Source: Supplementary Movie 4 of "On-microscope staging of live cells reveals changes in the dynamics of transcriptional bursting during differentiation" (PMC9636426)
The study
The authors film transcription of the mouse α-globin gene in live erythroid cells grown from mouse embryonic stem cells as embryoid bodies, and stage each cell under the microscope with antibodies to two surface markers, CD71 and Ter119.

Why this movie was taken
It is one of four example cells (Movies 1-4) from day 6 of differentiation. One Hba-a1 allele carries 24 PP7 loops; the coat protein PCP-GFP binds the loops in new RNA, so a bright nuclear spot reports nascent transcription. Some cells also have cytoplasmic GFP foci, which were not analysed. Spinning-disc stacks were taken every 2.5 min for 1 h. (A) GFP in the cell over time; the red circle marks the transcription spot location. (B) Spot intensity from A, plotted over 0-60 min. (C) Still maximum projections of CD71, PCP-GFP and Ter119, collected after the time-lapse. (D) CD71 and Ter119 levels of this cell (red) against all cells (open circles). No scale bar.

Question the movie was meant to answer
How does α-globin transcription in this one cell behave over an hour, and where does the cell lie on the CD71/Ter119 plot?

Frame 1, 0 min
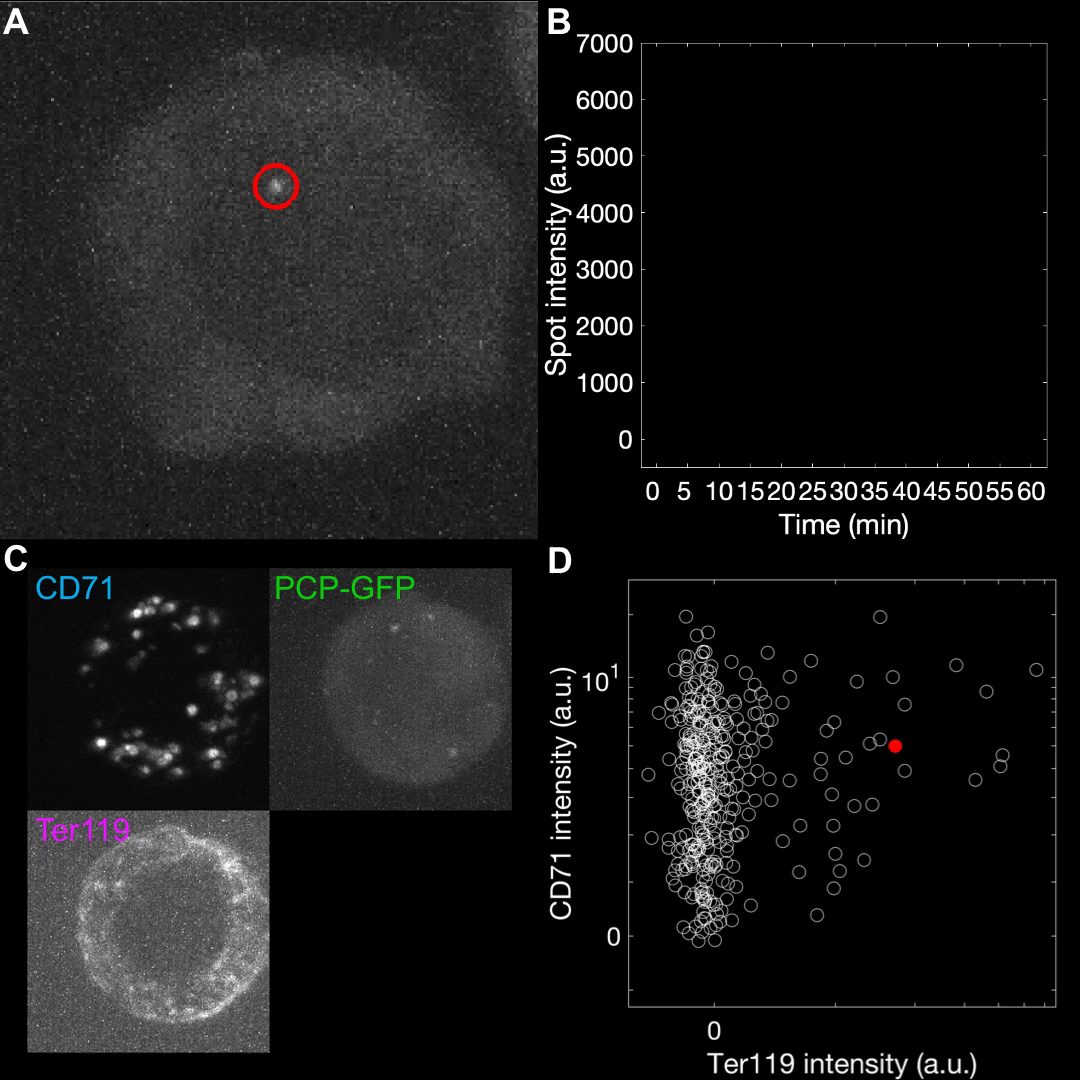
This erythroid precursor is transcribing its tagged α-globin allele as filming begins: PCP-GFP gathers into one compact, modest spot toward the edge of the dim region that is probably the nucleus. RNA polymerase II copies Hba-a1, each new transcript folds its PP7 loops, and PCP-GFP binds them, so the spot's brightness follows the amount of RNA still at the gene. It rises as polymerases initiate and falls as finished transcripts leave. Because the gene is short, the signal can follow changes in initiation within minutes. In erythroid cells, GATA1 and other factors acting through distant enhancers drive this promoter, and many genes fire in bursts. The hour of sampling asks whether this allele does so or stays on; the trace is still empty, so one spot cannot tell.

The stage markers, imaged afterwards, place the cell beyond most of the population. Ter119, a late erythroid surface marker, outlines the membrane and is higher than in most cells, while CD71, the transferrin receptor that imports iron for haem, remains substantial. CD71 sits in cytoplasmic puncta around the nucleus, probably endosomes carrying internalised receptor and antibody. The cell is therefore probably a maturing erythroblast still taking up iron.

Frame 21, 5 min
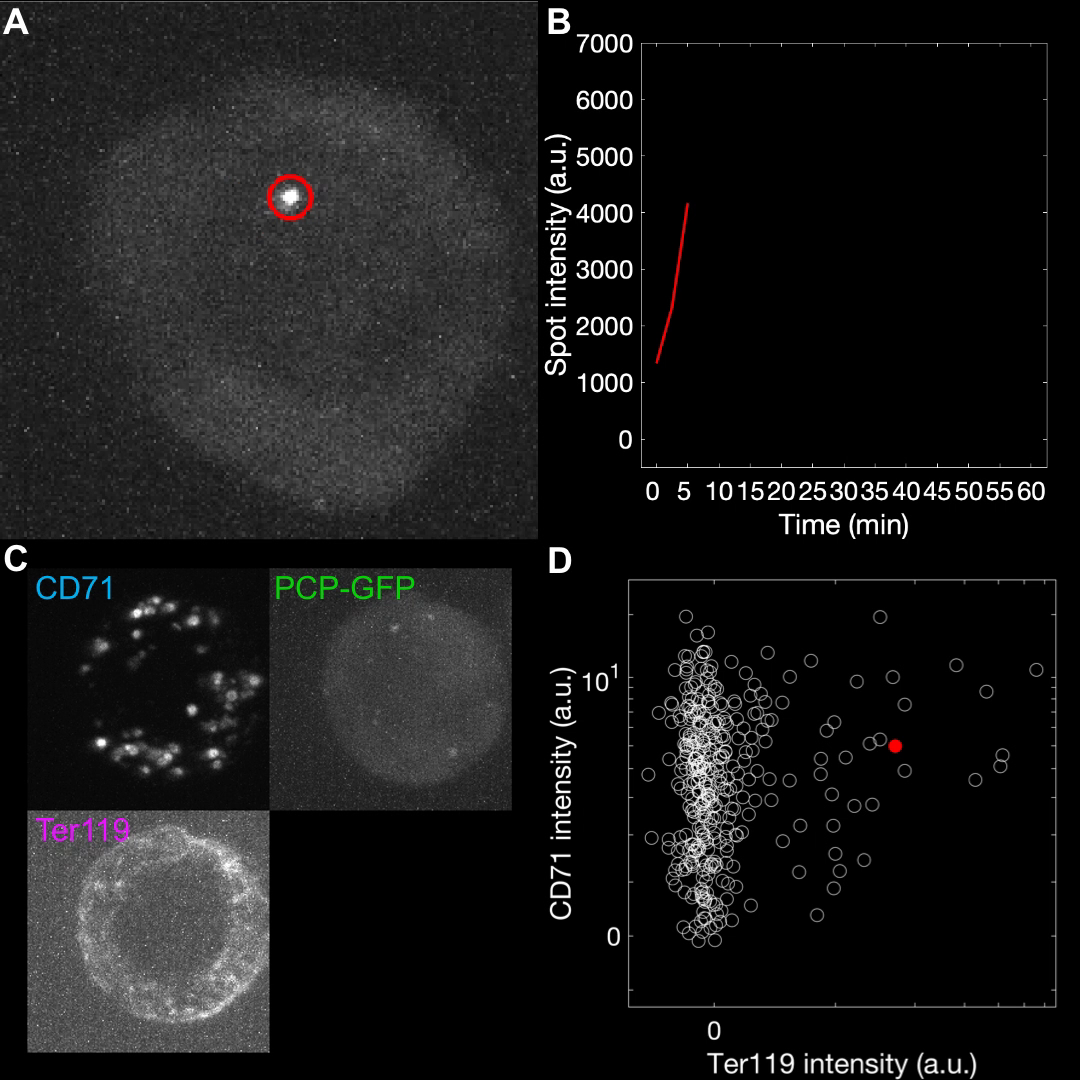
The allele is ramping up: new α-globin RNA is accumulating at the gene faster than finished RNA leaves. The PCP-GFP spot roughly triples over three samples, from about 1,350 to 2,300 to 4,150 units, with the larger gain in the second step. At elongation rates known from other genes, a polymerase would cross this short gene within a few minutes at most, so a rise this large probably needs many polymerases initiating in close succession rather than a few RNAs lengthening. Slower cleavage or release could add to it, since the spot reports RNA held at the gene, not initiation alone. The diffuse PCP-GFP does not brighten in parallel, which argues for a local change at the locus.

This looks like the rising phase of a burst, but only a later fall would separate that from a climb to a sustained level. Meanwhile the cell bulges on one side, probably through cortical actomyosin activity, and the spot shifts only slightly.

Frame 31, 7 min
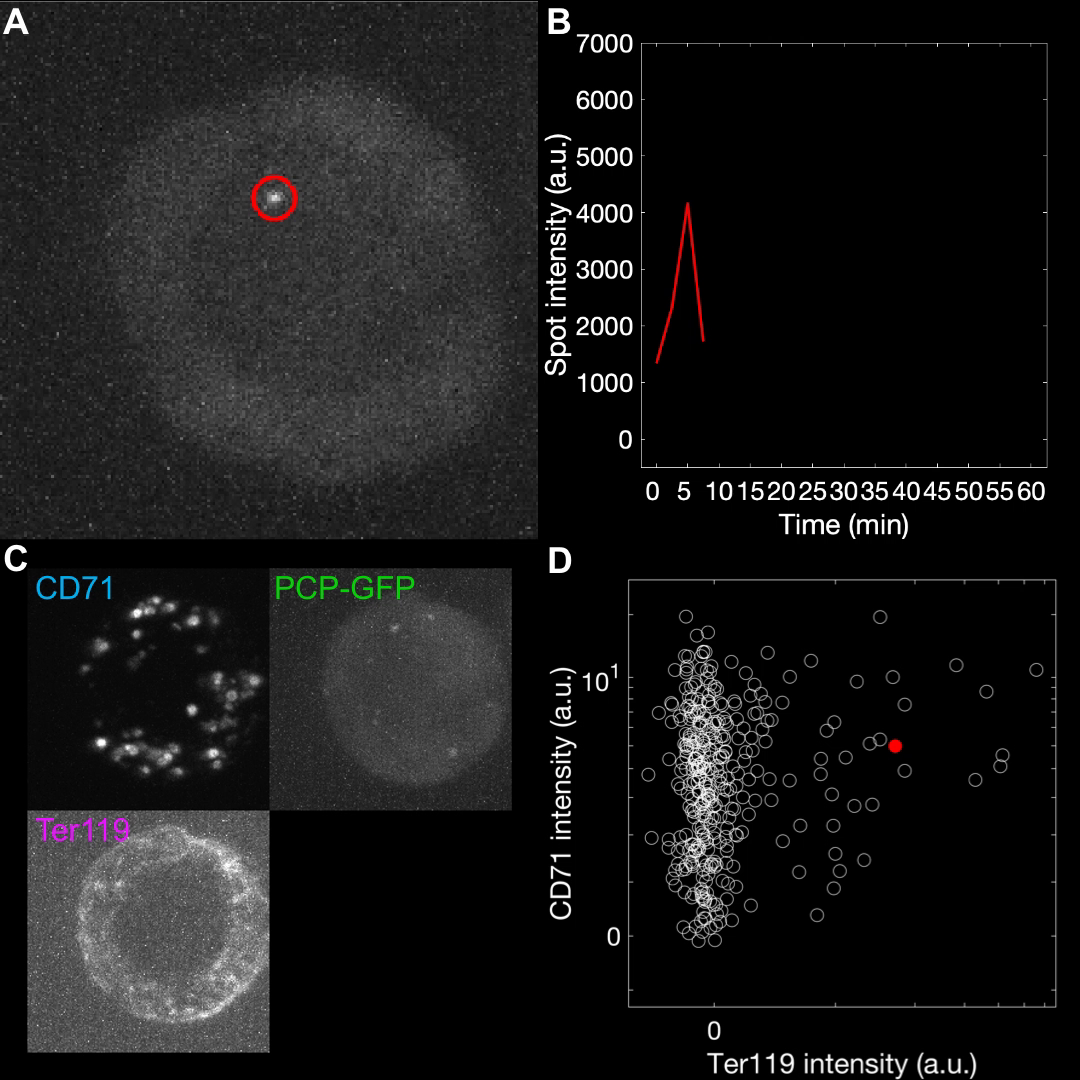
The allele has slipped back from its peak: α-globin transcripts are now leaving the gene faster than new ones replace them. The PCP-GFP spot drops from about 4,150 to 1,720 units in one 2.5 min step, while the diffuse PCP-GFP stays about the same, so bleaching or loss of coat protein is an unlikely cause. Probably initiation slowed sharply, and the polymerases already on the gene ran to the end, where their RNAs were cleaved and released. Losing more than half the signal this fast means that much of the RNA stays at the locus for only a few minutes, as expected for a short gene.

This argues against a climb to a sustained level and favours a brief burst, though its peak rests on one sample. The spot remains slightly above its starting level, so the allele is not clearly off; residual initiation or slowly released RNA could maintain it. The cell's bulge has also relaxed into a rounder outline, with no evident link to the transcriptional drop.

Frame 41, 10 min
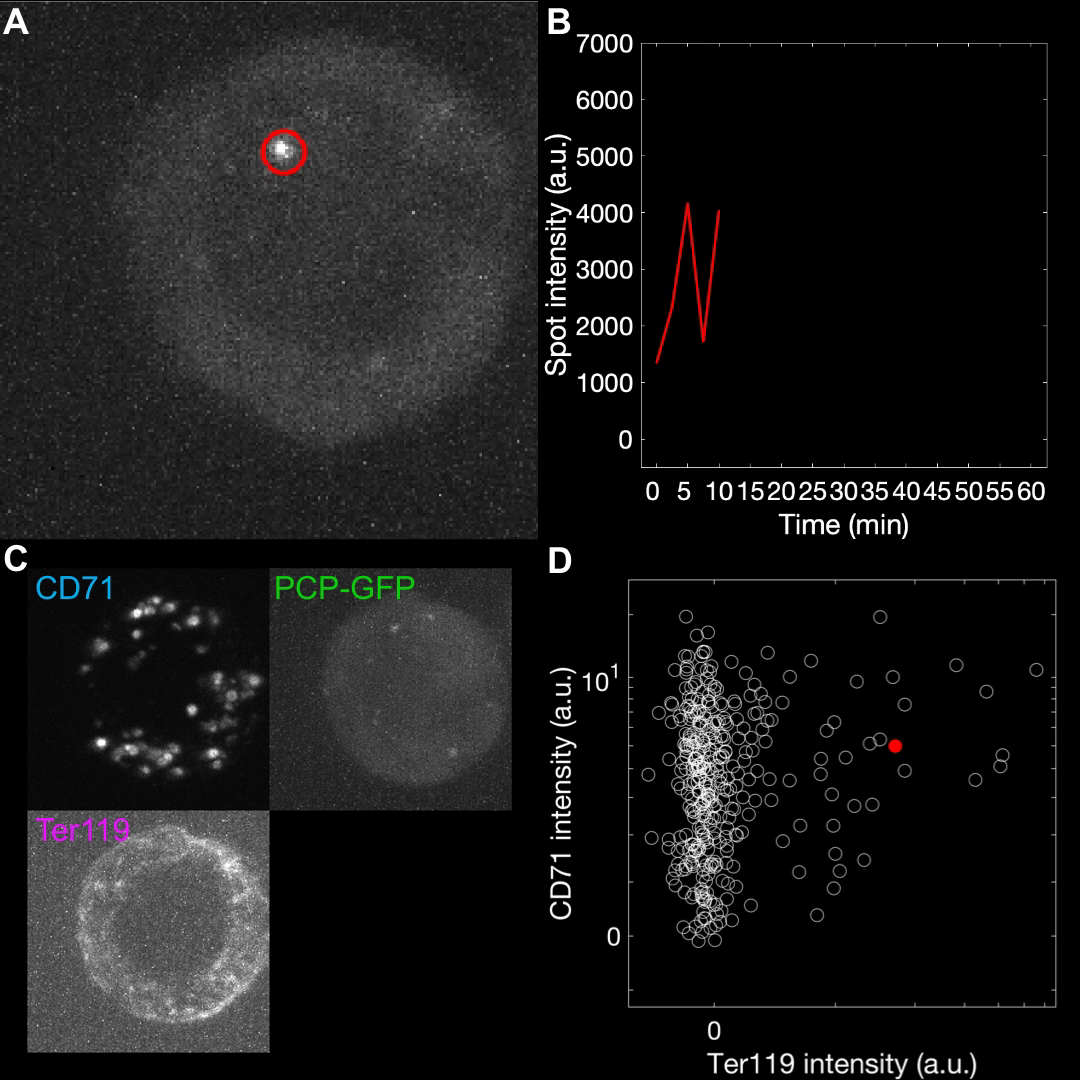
The allele has refilled with nascent α-globin RNA almost as fast as it emptied. The PCP-GFP spot climbs from about 1,720 to 4,030 units in one 2.5 min step, close to its 5 min peak, and looks brighter and broader within the nucleus. A new group of polymerases has probably initiated in close succession, which implies that the promoter stayed able to fire, or regained that ability, within minutes.

This changes my reading of the 7 min drop: it may have been a short gap within a longer active period rather than the end of an isolated burst. Two separate, closely spaced bursts would fit equally well, because sampling every 2.5 min barely resolves the gap. Since the low point rests on one sample, a measurement dip also remains possible.

The cell has shifted and tapered at the end away from the spot, but the locus moves largely with it, so the cell's movement does not obviously explain the rise.

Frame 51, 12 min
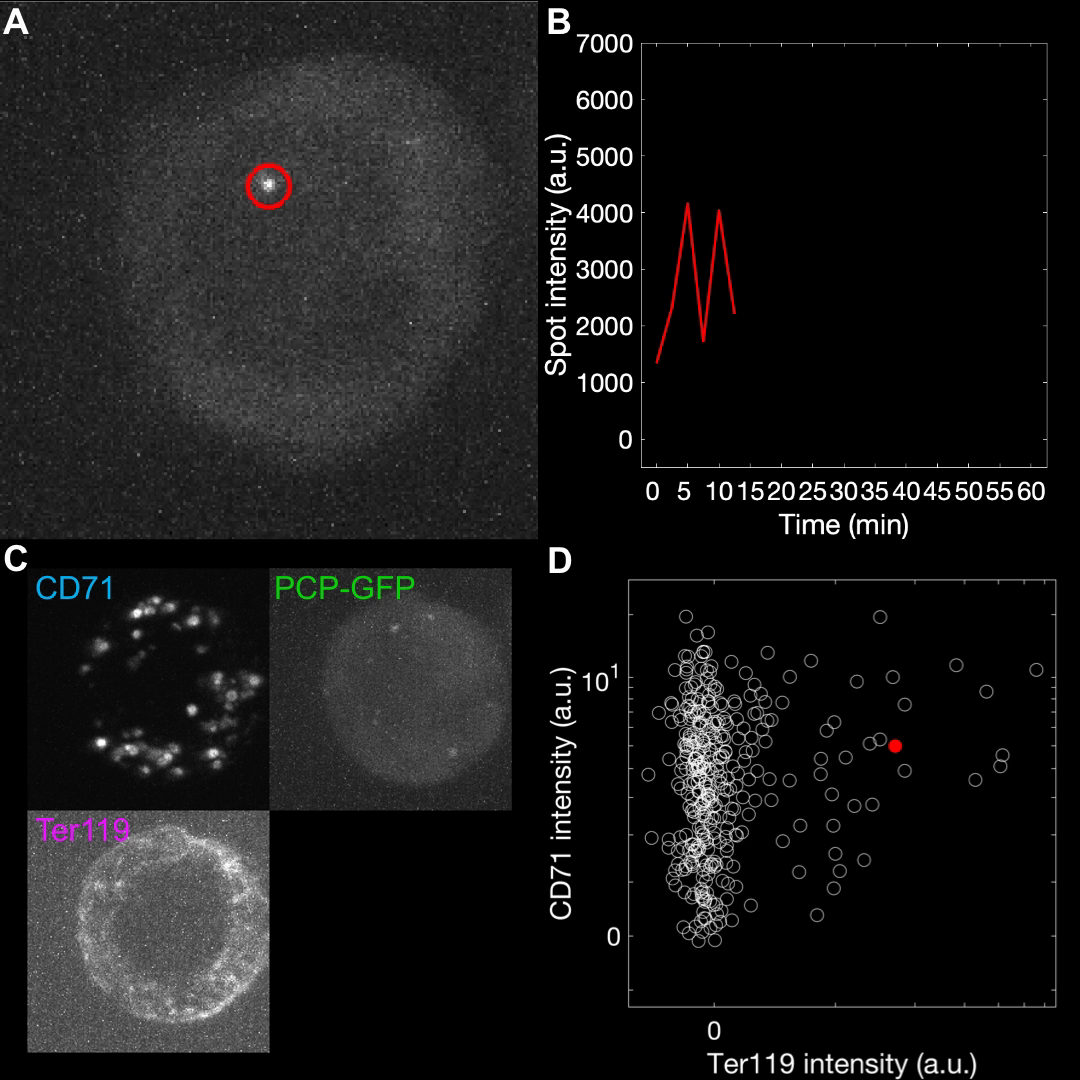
The allele has lost nascent α-globin RNA again: the PCP-GFP spot falls from about 4,030 to 2,220 units and becomes smaller, while the diffuse PCP-GFP looks unchanged. Initiation has probably slackened once more, letting transcripts already under way finish and leave faster than they are replaced.

With two peaks of similar height and a second trough that again stops above the starting level, the allele seems to fluctuate within an active period, never clearly shutting off. Polymerases may be loading in closely spaced groups, with some RNA always left at the gene. However, the signal has now reversed at each of the last three samples, so faster swings could lie hidden between them, and measurement noise may exaggerate the swings. The apparent 5 min rhythm should not be taken as a real period.

The cell has lost its taper and shifted, largely carrying the locus along, so its movement does not obviously explain the drop.

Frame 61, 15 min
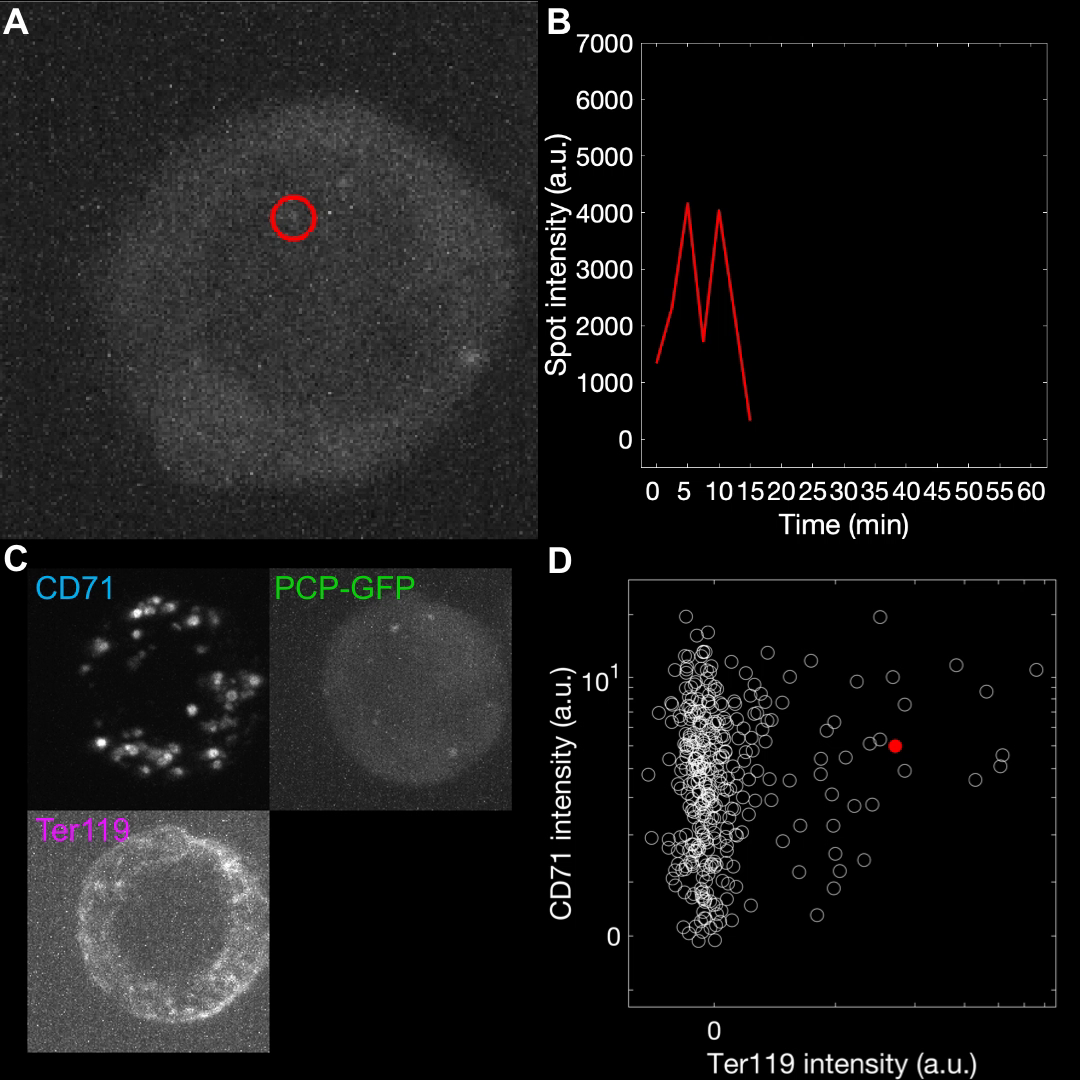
The allele has now all but emptied of nascent α-globin RNA, and its promoter has probably stopped firing. The PCP-GFP spot falls from about 2,220 to 340 units, leaving barely a trace above the nuclear haze. Initiation must have stayed low long enough for almost all the polymerases on the gene to finish and their RNAs to leave, which took about 5 min from the second peak. The diffuse PCP-GFP persists, so the coat protein has not run out.

This corrects my 12 min reading: that sample was partway through a decline, not a second trough, and the allele can shut off. The two peaks now look like one active period with a dip, or two close bursts. One low sample cannot show how long the silence lasts, and 340 units may be only background.

A second speck, about as faint as the trace, lies near the nuclear edge on the side nearer the locus, so the exact locus position is uncertain. The choice hardly matters for the reading, because either speck is far weaker than the spot at 12 min. A clearly brighter focus lies near the cell margin, outside the probable nucleus, and is probably one of the cytoplasmic GFP foci.

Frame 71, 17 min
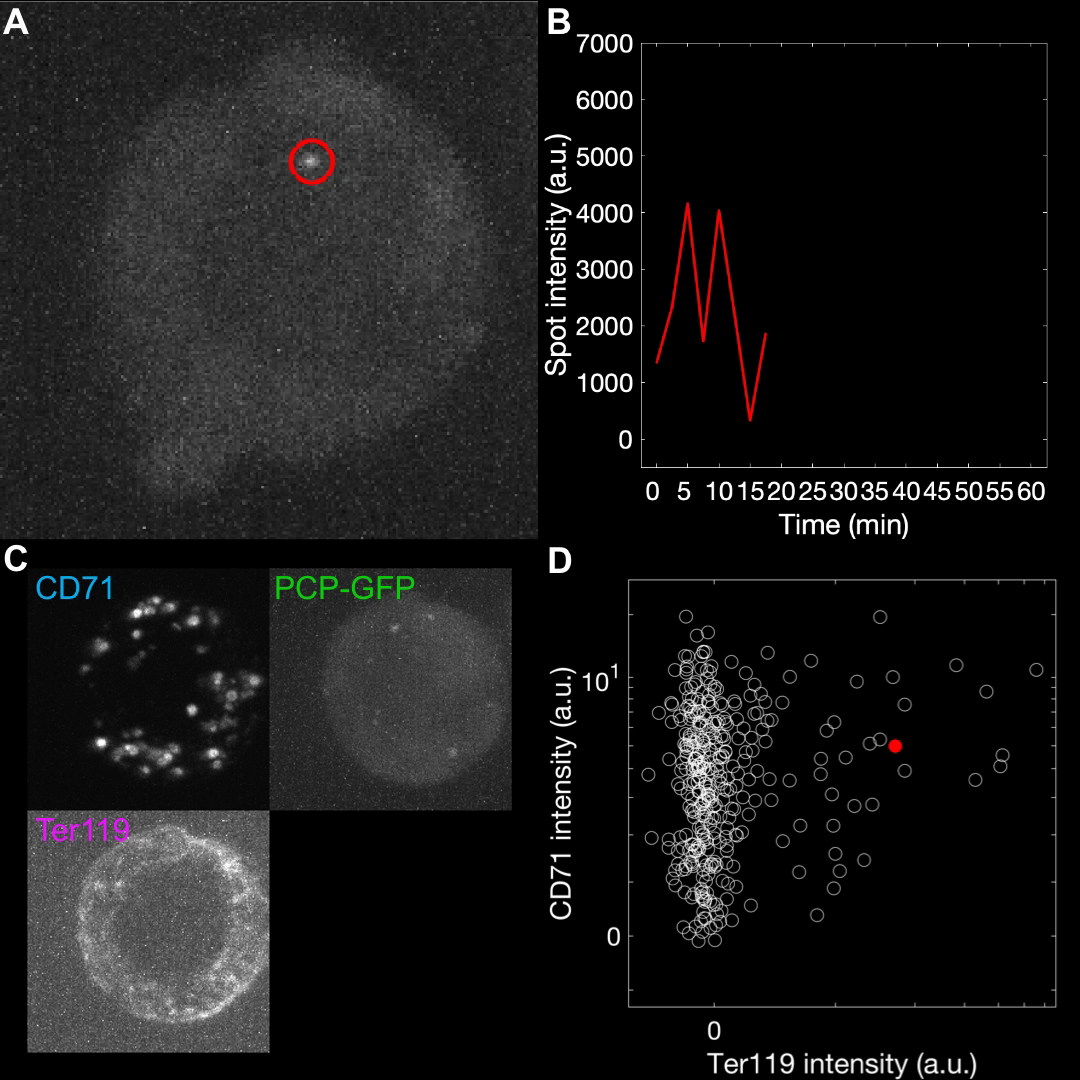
The allele has restarted: α-globin RNA is building up at the gene again after no more than a few minutes near zero. The PCP-GFP spot climbs from about 340 to 1,870 units in one step and is once more compact and distinct, while the diffuse PCP-GFP barely changes. Because the locus had almost emptied, this signal is probably mostly new transcripts from freshly initiated polymerases. The 15 min silence was therefore a short pause, and the promoter probably stayed primed, perhaps with its activators and enhancer contacts in place, though the movie shows neither. The spot is still under half its earlier peaks, so this could be a burst beginning or a weaker one.

The cell has elongated, with a protrusion opposite the locus, and the spot has moved with the advancing near side. Relative to the cell, the spot now lies closer to the second faint speck of 15 min than to the position marked then, so the locus may have been misplaced by a short distance. Both specks were faint, so the minimum itself stands. The focus near the margin has faded while the gene brightened, which fits a separate cytoplasmic structure.

